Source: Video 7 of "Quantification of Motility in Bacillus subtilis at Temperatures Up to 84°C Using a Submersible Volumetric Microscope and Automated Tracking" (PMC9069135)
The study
The authors put a digital holographic microscope inside a heated water bath, film Bacillus subtilis (type strain ATCC 6051) in motility medium at a series of temperatures, and analyse how the cells move with automated tracking. Heat-killed cells, filmed separately, are the control.

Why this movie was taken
It is the 84 °C recording, the highest sample temperature in the series, of cells that were not killed beforehand. There is no stain or fluorescent marker: each frame is a grey amplitude image computed from a hologram, after subtraction of background (for temperatures above 50 °C the paper describes subtracting frame from frame). It shows part of the field at a single focal plane in a chamber 1 mm deep; the height of the plane is not stated. One panel, 250 frames at 15 frames/s, about 17 s. Scale bar 20 µm. No clock or temperature label is printed.

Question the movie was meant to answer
What movement, if any, do objects in the sample show at 84 °C, and is it active swimming or passive motion?

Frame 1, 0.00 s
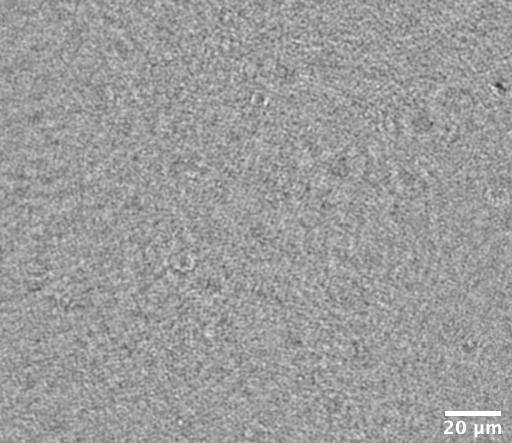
Bacillus subtilis is a rod a few micrometres long that swims by rotating many flagella bundled behind the body. Membrane motors turn them, driven mainly by protons flowing inward through the MotA/MotB stators, with a sodium-driven MotP/MotS set also known in this species. When the bundle comes apart the cell tumbles and reorients, so a swimmer would show directed runs broken by turns.

Heat pulls on this system in two directions: warmer water is thinner and motors turn faster, but membranes leak protons and proteins unfold. At 84 °C, far above the species' growth limit of roughly 50–55 °C, I would expect vegetative cells to be losing or to have lost their motive force; spores, if present, could survive but do not swim. The test is whether anything moves actively or is only jostled by Brownian motion and carried by fluid flow.

In this first frame only a few objects stand out: a bright pair of spots and a dark speck, each roughly cell-sized, plus faint rings that probably come from particles above or below the focal plane. Because the background subtraction can remove stationary cells, this sparseness is not a cell count. One frame cannot tell living cells from dead ones or debris, nor show motion.

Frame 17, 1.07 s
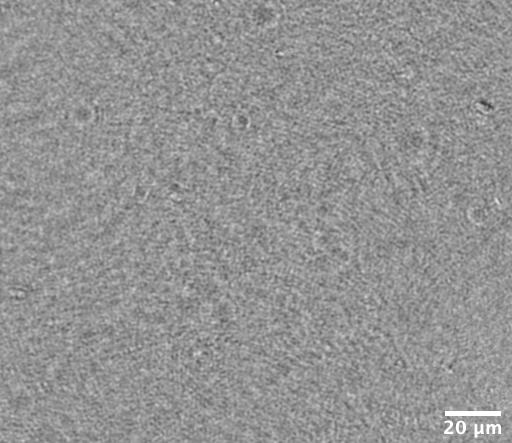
The cell-sized objects are being carried together by the fluid, and none shows flagellar propulsion over this second. The dark speck, the bright pair and a faint ring lying beyond the speck each travel about 8–10 µm along nearly parallel paths. Independent swimmers would choose their own headings and break their runs with tumbles. Water at 84 °C is only about a third as viscous as at room temperature, so I estimate Brownian motion would move a micrometre-sized body roughly 2 µm in this time, in random directions. The shared displacement exceeds that, so bulk flow, perhaps thermal convection, is the likeliest cause.

The speck fades, grows fringes and darkens again as it travels, probably because it rotates passively or shifts in depth; the frame subtraction may add to this. This fits cells whose motors have lost their ion gradient or been denatured, but drift alone does not prove that, and slow swimming could hide beneath it.

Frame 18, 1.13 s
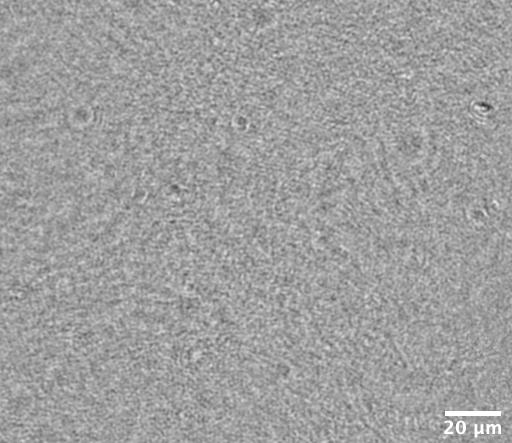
Little changes in this single frame step of about 67 ms, and no cell shows a burst of swimming. The dark speck and the short bright object near it each shift by roughly a micrometre, in a similar direction, while the fainter out-of-focus rings move less. I estimate that Brownian motion alone would displace a micrometre-sized body by about 0.6 µm in this time in such thin, hot water, so a step this small could be jostling added to the slow shared drift.

The speck also changes from an oblique dark bar to a more compact spot ringed by fringes. If it is a rod-shaped cell, it has probably turned slightly or moved in depth; thermal rotation can swing a short rod by some ten degrees or more in one frame. No motor is needed for that, but one step is too brief to exclude weak propulsion.

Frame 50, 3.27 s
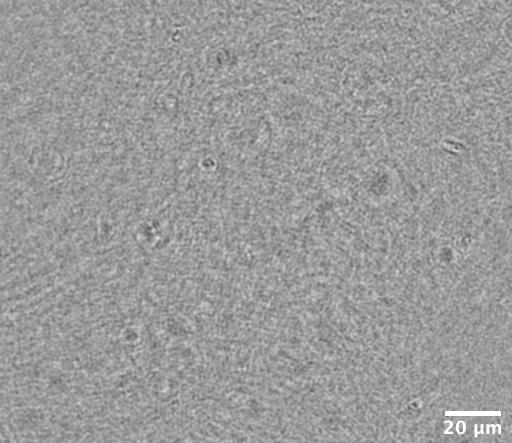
The suspended bodies keep travelling as one population, the signature of moving fluid rather than of swimming. The dark speck, a ring with a small companion downstream of it and several ring-shaped or diffuse bodies scattered over the field each cover roughly 15–20 µm in the same direction, at about 7–9 µm/s, without runs or turns. One faint far-side body shows a bright edge that hangs almost in place for about 0.6 s from 1.5 s, but its whole path, about 16 µm, keeps the shared heading. Its visible edge probably changed as it tilted or crossed interference fringes; a real halt is less likely. The other differences are no more than the few micrometres I estimate Brownian motion would add over two seconds.

Out-of-focus bodies keep pace with sharper ones, so the lag I noted over a single frame was not sustained. A convection cell filling the 1 mm chamber could probably carry nearby depths almost equally; drift of the whole sample would look similar.

The speck now appears as a tilted, striped bar, probably a rod turned passively or shifted in depth. Any flagellar thrust is too weak to separate it from its neighbours, though this cannot show whether the cells are dead.

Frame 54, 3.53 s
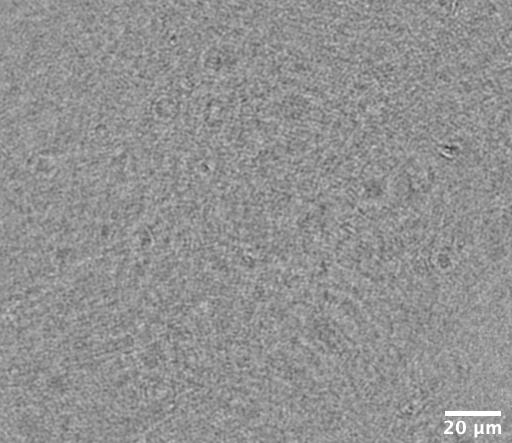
The fluid still carries the cell-sized bodies as one group, and none breaks away under its own power. The striped bar and the compact bodies across the field each move about 2 µm in the same direction as before, close to the earlier 8–9 µm/s. Differences of a micrometre or so between them fit my estimate of about 1 µm of Brownian wandering per axis over this time. A *B. subtilis* cell swimming at 20–30 µm/s, typical of healthy cells in other work, would have added 5–8 µm along its own heading.

Several bodies lose contrast, some within two or three frames and others later, while the bar stays distinct and its stripes change. That staggering fits particles shifting a micrometre or so through the focal plane, with frame subtraction possibly contributing. It should not be read as lysis: nothing bursts or sheds fragments, and the bar's changes need only passive rotation or depth shifts.

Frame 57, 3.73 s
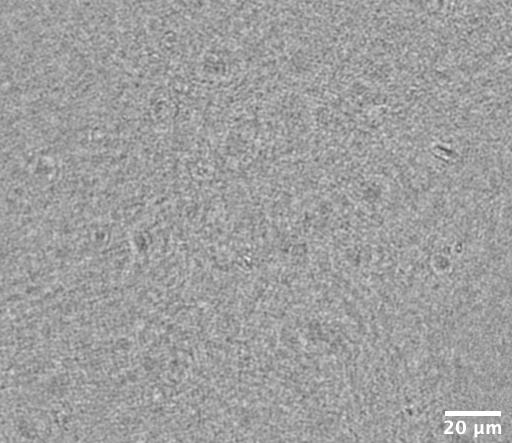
The shared flow still carries the bodies, and no cell swims free of it. Two dark bodies on the far side of the field move about 2.3–2.5 µm in the established direction, while the striped bar and the large ring move nearer 1.4 µm. The drift so far predicts about 1.7 µm, and I estimate Brownian scatter near 1 µm per axis over 0.2 s, so these differences need no motor.

Beside the large ring, a small body barely visible at first sharpens over three frames into a compact spot while keeping close company with the ring. It probably moved into focus rather than swimming in, since it shows no independent travel. The bar changes from broken patches into a cleaner oblique rod with parallel fringes, consistent with an intact cell or short chain rotating passively or shifting in depth. An intact outline says nothing about whether its membrane still holds an ion gradient.

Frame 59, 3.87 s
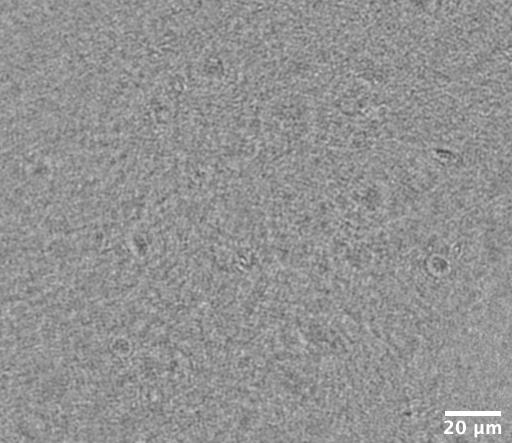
The fluid goes on carrying the bodies as a group, and no cell swims out of it. The striped bar, a compact mid-field body and a dark body on the far side of the field each shift about 1–1.3 µm in the established direction, as drift at 8–9 µm/s predicts. The large ring advances only about half a micrometre, but I estimate Brownian scatter of about 0.6 µm per axis over 0.13 s, enough to hide one short step. A healthy swimmer would have added roughly 3–4 µm.

The large ring gains a crisper rim while its companion fades, and another ring emerges elsewhere. Such opposite changes argue against a field-wide contrast shift and fit particles wandering separately in depth, so the companion has probably passed through its best focus.

The bar now looks flatter, with one dark edge. A small thermal rotation or tilt of a rod could do this without flagellar torque.

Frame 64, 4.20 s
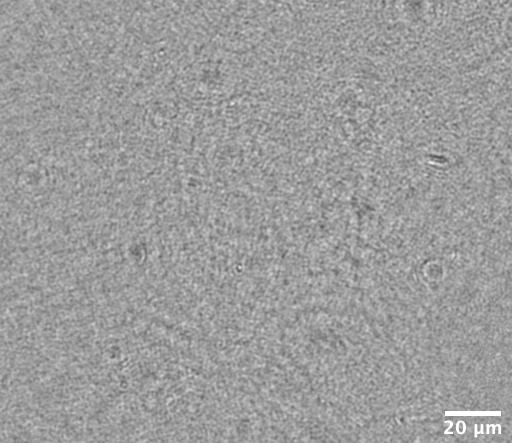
The fluid still carries the suspended bodies, and no cell swims free of it. The bar, the large ring, the compact mid-field body and a dark body on the far side of the field each travel about 2–3 µm in the same general direction. Drift at 8–9 µm/s predicts 2.8 µm, and I estimate Brownian scatter of about 1.3 µm per axis over this third of a second. A healthy swimmer would have added 7–10 µm along its own heading.

The mid-field body hangs back for the first few frames and then catches up, which supports a Brownian hesitation, or an unsteady outline, rather than a cell holding against the flow. It shrinks from a striped patch to a tiny spot over the last two frames, probably a short rod turning toward end-on or a small particle coming into focus.

The bar stays elongated while its edges exchange contrast, and the ring's dark centre fades, both compatible with passive tilt or depth shifts. Weak residual motor activity remains possible.

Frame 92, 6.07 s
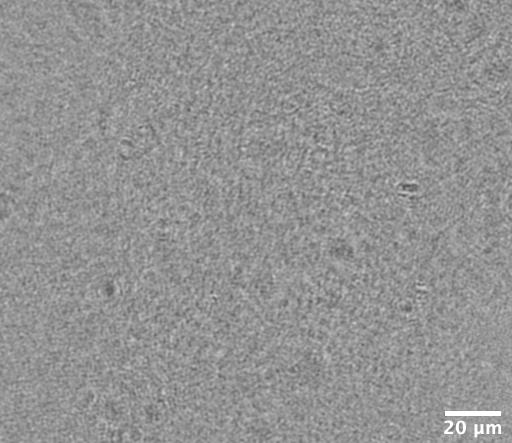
The fluid still carries the suspended bodies as one group, with no sign of flagellar thrust. Over 1.87 s the striped bar, the ring and its companion, the mid-field spot and the bodies on the far side each move about 14–17 µm along similar paths, or 7.5–9 µm/s. The scatter fits the 2–2.5 µm per axis I estimate for Brownian motion.

The bar offers a sharper test, because a swimming rod advances along its long axis. It travels at roughly 45° to that axis, and the 2 µm or so by which it trails the group lies mostly across it, where a flagellar bundle would not push. It stays within a modest angle of its starting tilt, whereas a short rod should swing widely in water this thin, so it is probably a long cell or a chain.

The large ring shrinks to a compact dark spot, blurs, then darkens again while its companion reappears as a small striped body. This supports reading rings as bodies out of focus, wandering in depth. Weak residual motor activity remains possible.

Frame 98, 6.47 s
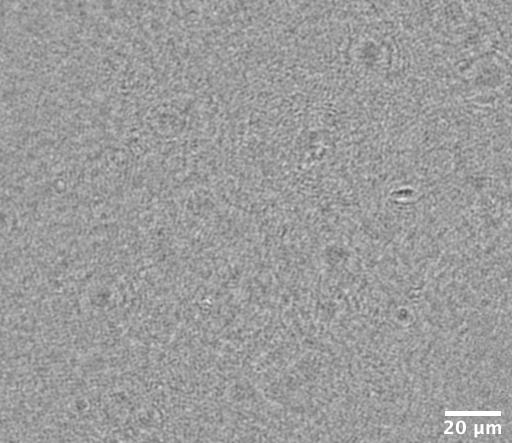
The fluid still carries the bodies as one group, and no cell swims free of it. Over 0.4 s the bar, the ringed spot, its striped companion and the bodies on the far side each move about 2.5–4.5 µm along the established path. Drift predicts about 3.4 µm, give or take the 1 µm or so per axis I estimate for Brownian motion. A healthy swimmer would have added 8–12 µm.

The spot and companion share the same flow, so their spacing largely cancels it. That spacing stays near 9.5 µm, with no sign of thrust from either.

The bar tips only a few degrees one way, levels, then tips a few degrees the other way while still travelling mostly across its long axis. I estimate thermal rotation of roughly 10° in 0.2 s for a 6 µm rod, so this gentle rocking suits a long cell or chain without working flagella.

Two large rings gain contrast while bodies on the opposite side fade, probably from separate depth shifts. Weak motor activity remains possible.

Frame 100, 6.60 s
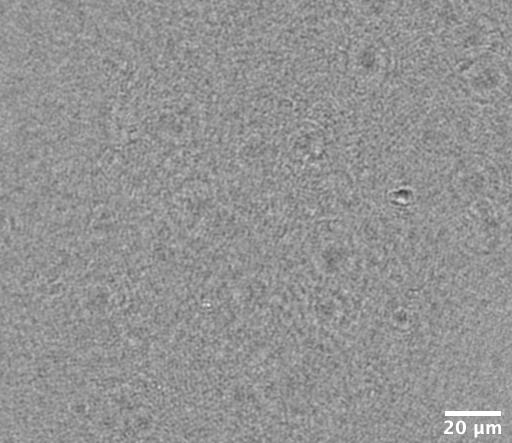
The fluid keeps carrying the bodies along, and no cell swims free of it. Over 0.13 s the ringed spot and the mid-field spot each move about 1.2–1.5 µm, roughly the 1.1 µm that drift predicts, while the bar advances only about 0.6 µm. I estimate Brownian scatter of about 0.6 µm per axis, so the bar's short step needs no explanation beyond jostling. Larger ring-shaped and diffuse bodies also shift, but their blurred centres are too uncertain for so short a step. A healthy swimmer would have added 3–4 µm along its own heading.

The bar changes most: its parallel dark and bright stripes tip slightly, then give way to a more compact figure, dark toward one end with a bright patch beside it. A rod tilting out of the focal plane by thermal rotation could do this, with no flagellar torque needed.

The spot's rim broadens and its companion loses most of its stripes, probably as both leave focus. That makes their spacing a weaker test of thrust here than before.

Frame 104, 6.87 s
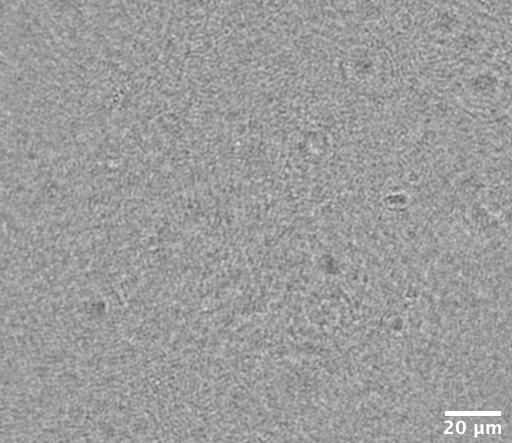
The fluid still carries the bodies as a group, and no cell swims free of it. Over 0.27 s the bar, the ringed spot, a diffuse dark body beside them and two large rings each move about 2-3 µm along the established path, against 2.3 µm expected from drift. A healthy swimmer would have added 5-8 µm along its own heading.

The striped companion advances only about 1.5 µm, so its spacing from the spot widens by roughly 1 µm. Independent Brownian wandering of two particles can account for that.

The bar shortens to a compact pair of stripes, then lengthens into a dark rod with a bright rim, lying at nearly the same angle. This reversal fits an intact rod tilting and shifting in depth, and makes permanent shrinkage or lysis unlikely. Meanwhile the mid-field spot fades, while a diffuse body on the far side condenses into a dark spot, probably as each moves separately in depth. Weak motor activity remains possible.

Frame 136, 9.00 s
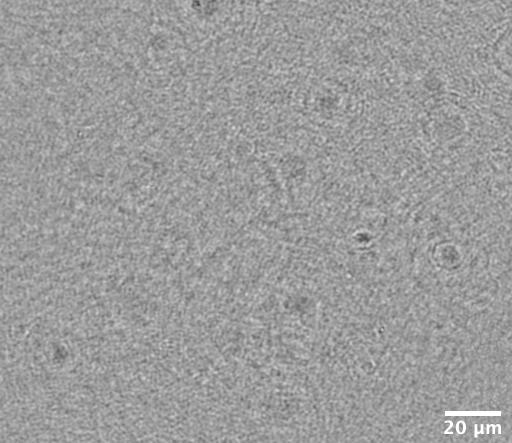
The fluid still carries the suspended bodies as one population, and no cell breaks from it. Over 2.13 s the bar, the ringed spot, its companion, two large rings and a dark body on the far side each move about 16-21 µm along nearly parallel paths. Drift predicts 17-19 µm, and I estimate Brownian scatter of about 2.5 µm per axis. The bar advances evenly, with no runs or pauses; a healthy swimmer would have added 40-60 µm of path.

A body near the bar sharpens into a clear ring while moving with the flow at about 9 µm/s, so it probably shifted in depth. Other bodies drift into view from upstream, as flow would supply them.

The bar's dark core shortens and rounds by 8.27 s, then partly lengthens again, probably an intact rod tilting out of the focal plane and back. While it is compact its axis is unclear, so its travel across that axis is weaker evidence here. Weak motor activity remains possible.

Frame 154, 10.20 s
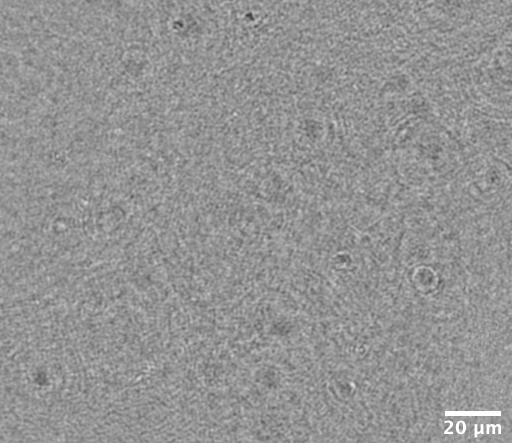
The fluid keeps carrying the suspended bodies together, and no tracked cell swims free. Over 1.2 s the compact remnant of the bar, the clear ring near it and dark or diffuse bodies across the field each move about 9.5-11.5 µm on nearly parallel paths. Drift at 8-9 µm/s predicts 10-11 µm, and I estimate Brownian scatter near 2 µm per axis. A healthy swimmer would have added 24-36 µm of path.

A dark body that enters from upstream is a fresh test: it immediately takes up the shared heading and speed.

The bar stays a compact, rimmed oval and pales at the end. This fits an inclined or defocused rod, but without a clear axis it no longer supports a long cell or chain. The ring loses its rim, fades and sharpens again without leaving the flow, as depth wandering would produce. Weak thrust, or a swimmer crossing this plane only briefly, could still be missed.

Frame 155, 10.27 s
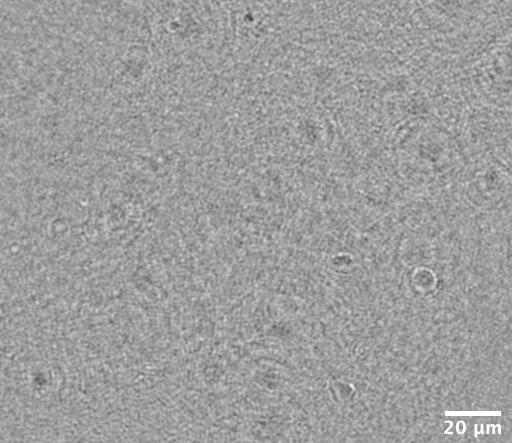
Almost nothing changes for the cells in this single 67 ms step, and none shows a burst of swimming. The clear ring, a small oval body about 30 µm from it and several bodies across the field each shift roughly 0.5-1 µm in the established direction. Drift predicts about 0.6 µm, and I estimate Brownian scatter of about 0.4 µm per axis. A healthy swimmer would have added 1.3-2 µm, so one step is a weak test, but the ring and oval keep their spacing, with no sign of thrust from either.

The oval resolves into a flatter dark body with a bright edge, and the ring's rim becomes more continuous, while a dark speck on the far side fades. Such opposite changes fit separate small shifts in depth or passive tilts, with frame subtraction possibly adding to them. They reveal nothing about membrane or motor state.

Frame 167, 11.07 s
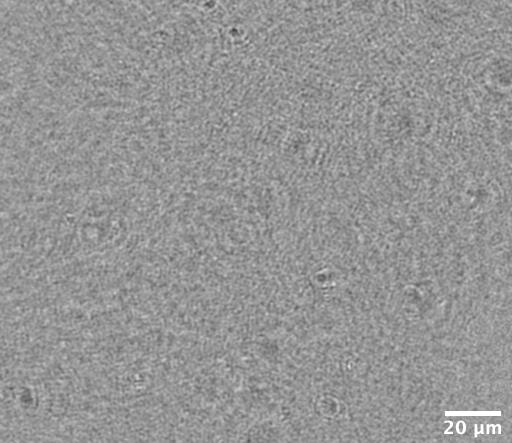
The fluid is still carrying the suspended bodies together, and no cell swims free of it. Over 0.8 s the oval, the clear ring and dark bodies across the field each move about 6–9 µm on similar headings. Drift predicts 6.4–7.2 µm, and I estimate Brownian scatter of about 1.5 µm per axis. A healthy swimmer would have added 16–24 µm of path.

The oval travels farthest, about 9 µm, and its spacing from the ring widens by roughly 3 µm, though the ring's centre is blurred by the end. It advances without a dash or turn, and independent wandering of two particles can account for the gap, though not exclude very weak thrust.

The oval turns compact and pale, darkens within a bright rim, lengthens obliquely, then shrinks again. The ring's rim breaks, partly reforms and fades. Each keeps travelling meanwhile, as expected of bodies tilting or shifting in depth. Another dark body enters from upstream and follows the shared path, so newly supplied bodies still show no independent swimming.

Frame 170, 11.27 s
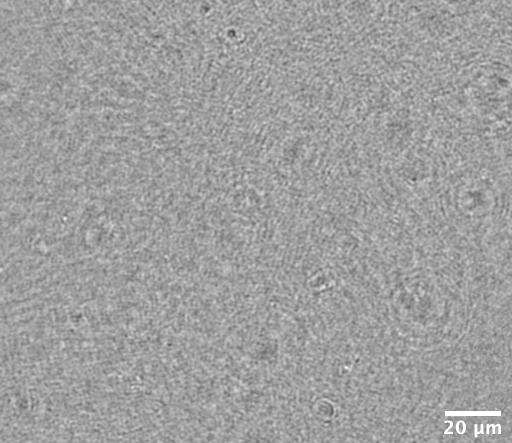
The fluid still carries the suspended bodies together over this 0.2 s, and no cell swims free of it. The oval, a sharper-rimmed ring downstream of it, a tiny bright speck between them and two dark bodies on the upstream-facing side of the field mostly move about 1-2.3 µm on the shared heading. Drift predicts 1.6-1.8 µm, and I estimate Brownian scatter near 0.8 µm per axis. A healthy swimmer would have added 4-6 µm.

The oval's dark core breaks into an irregular patch with a bright streak, and the neighbouring clear ring dissolves into broad, faint fringes, while the downstream ring's rim stays crisp. This probably reflects separate tilts and depth shifts, with frame subtraction possibly contributing; the loss of outline is not evidence of lysis. The clear ring's centre is now too diffuse for its spacing from the oval to test for weak thrust, so slight residual motor activity remains possible.

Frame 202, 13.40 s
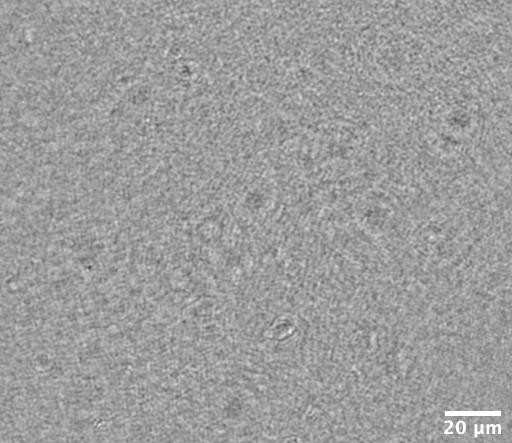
The fluid still carries the suspended bodies as one population, perhaps slightly faster than before, and no cell swims free of it. Over 2.13 s the oval and other bodies across the field mostly move about 18–21.5 µm on similar headings, or 8.6–10 µm/s. A healthy swimmer would have added 40–60 µm of path. The gain is small, about half a micrometre per second, and shared across the field, so a gentle change in the flow explains it better than motors.

The most striking change is in the most persistent body. From about 12 s the oval shows an axis again, now within about 15° of its travel, whereas as a speck in the first second it lay nearly square to it. A rod swung round this far should change speed markedly if it were driving itself. It moves at about 10 µm/s, within about 1 µm/s of its neighbours, so it is probably a passenger turned by thermal rotation, although slow thrust cannot be excluded.

Two dark bodies upstream close from about 13 to 8 µm while both keep drifting, and the oval gains about 4 µm on the ring downstream. I estimate relative Brownian scatter near 3.5 µm per axis, so chance wandering or a small flow gradient could suffice for both.

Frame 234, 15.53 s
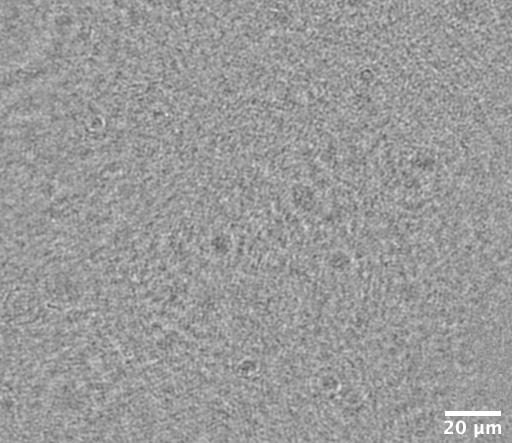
The fluid still carries the suspended bodies as one population, near its earlier pace, and no tracked cell swims free of it. Over 2.13 s the oval, an upstream dark speck and several blurred bodies mostly move about 18–21 µm on similar headings, or 8.5–10 µm/s. The spread fits the 2.5 µm or so per axis I estimate for Brownian motion, and the slight, shared slowing points to a fluctuating flow rather than motors.

The two upstream bodies that had drawn together now separate again, from about 8 to 12 µm, the fainter one dimming to a hollow ring as it drifts. Closing and then reopening while both keep the shared path is how two independently jostled particles behave, and it weakens the case for one of them swimming slowly toward the other.

The oval's core darkens, contracts to a spot and pales, while a ring emerges and keeps about 30 µm from it. A faint body ahead of the upstream speck also becomes a clear ring while drifting. Passive tilting and separate depth shifts remain the likeliest causes; weak motor activity cannot be excluded.

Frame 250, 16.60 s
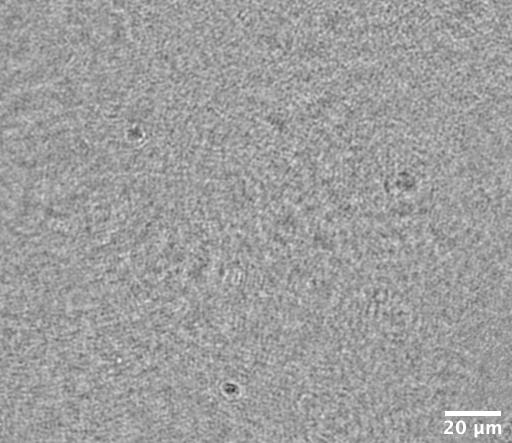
The fluid still carries the suspended bodies as one group as the recording nears its end, and no tracked cell swims free. Over 1.07 s a compact downstream body, a small speck across the field and a dark body on the upstream side each move about 9.5-11.5 µm on similar headings. This is close to the recent 8.5-10 µm/s, with differences inside the 1.8 µm or so per axis I estimate for Brownian motion. A healthy swimmer would have added 21-32 µm of path.

The downstream body darkens within 0.2 s, briefly pales, then darkens again without changing its steady advance, while its neighbour, about 30 µm away, fades. The small speck gains a dark core as a nearby ring dissolves. Separate depth shifts and passive tilts explain these opposite changes.

At 84 °C, then, the visible motion looks passive: flow plus Brownian jostling. Collapsed ion gradients or denatured motors are probable causes, but this movie cannot show either, and very weak thrust could still hide within the drift.

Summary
*B. subtilis* swims when ion-driven membrane motors turn a flagellar bundle, giving directed runs broken by turns. At 84 °C, far above its growth range, proton leakage and protein unfolding probably stop those motors. Throughout the recording, suspended cell-sized bodies behaved as passengers of the fluid. The most persistent one can be followed without a break from a dark speck at 0.00 s, through a striped bar at 3.73 s and an oval at 10.27 s, to a compact dark body at 16.60 s; it travelled about 145 µm along an almost straight path at about 8.8 µm/s. Other bodies, sharp or blurred, shared its heading and speed, and newcomers from upstream joined the same path. The shared pace was near 8.5 µm/s at first, about 9.3 µm/s from roughly 10 to 14 s, then near 8.6 µm/s, pointing to slightly changing flow. Bodies separately sharpened, tilted or faded, as expected if heat-driven Brownian motion turned them and shifted them in depth. No bursting or fragmentation was visible.

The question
The objects show passive motion: a steady common drift plus jostling. No tracked body shows runs, turns or a heading of its own. Once the drift is removed, the bodies followed wander by a mean square of about 0.6 µm² per axis in 0.2 s, 1.9 µm² in 1 s and 3.4 µm² in 3 s. That spread never accelerates, as independent swimming would make it do, and is no larger than Brownian motion in such thin water should give. Bodies sharing the drift are the easiest to follow, so this is not a census.

The persistent body gives a second test. If it is a rod, its axis lay nearly square to its path in the first second, oblique from about 3 to 6.5 s, and close to its path at 12–13 s, yet its speed stayed within about 2 µm/s of the drift. The other recordings frame the result: at 44 °C bodies move in all directions at a typical 30 µm/s, whereas heat-killed cells at 84 °C are also swept along, sharp ones at about 16–18 µm/s, with a blurred one moving slowly the opposite way. Living cells are therefore not needed for drift this fast.

The movie answers partly. It argues strongly against ordinary swimming in the visible bodies (*B. subtilis* swims at about 19–31 µm/s in other work [PMC7298715]), but slow thrust could hide within the drift, and stationary cells or cells at other depths could be missed. It does not show why propulsion is absent, whether the bodies are dead, or even that each is a cell.

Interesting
1. The persistent body kept a coherent form through repeated contrast changes for the whole 16.6 s. If it is a cell, its envelope may outlast its motility at 84 °C. Confidence is moderate for an intact body, low for an intact membrane. Imaging a membrane-potential dye with propidium iodide, both checked for heat stability, would separate lost ion gradient from lost barrier.

2. That body's apparent axis turned only about 40° in the first 6.5 s, roughly what I estimate for a rod about 6 µm long and less than a short cell should turn. It then looked compact, as if tilted toward end-on, and reappeared near 12–13 s with its axis swung about 90° from the start. It could be a long cell or a short chain; *B. subtilis* has a chained, sessile state in other work [PMC13277317]. Confidence is low, because tilt and focus alter the outline. Refocusing the holograms through depth would give its true length and rotational diffusion.

3. Some bodies were tiny and bright, such as the mid-field speck at 6.60 s. They might be heat-resistant spores, but debris or tilted rods are equally possible; confidence is very low. Refractive-index measurement, plating after 84 °C exposure, and a spore-deficient strain would test this.

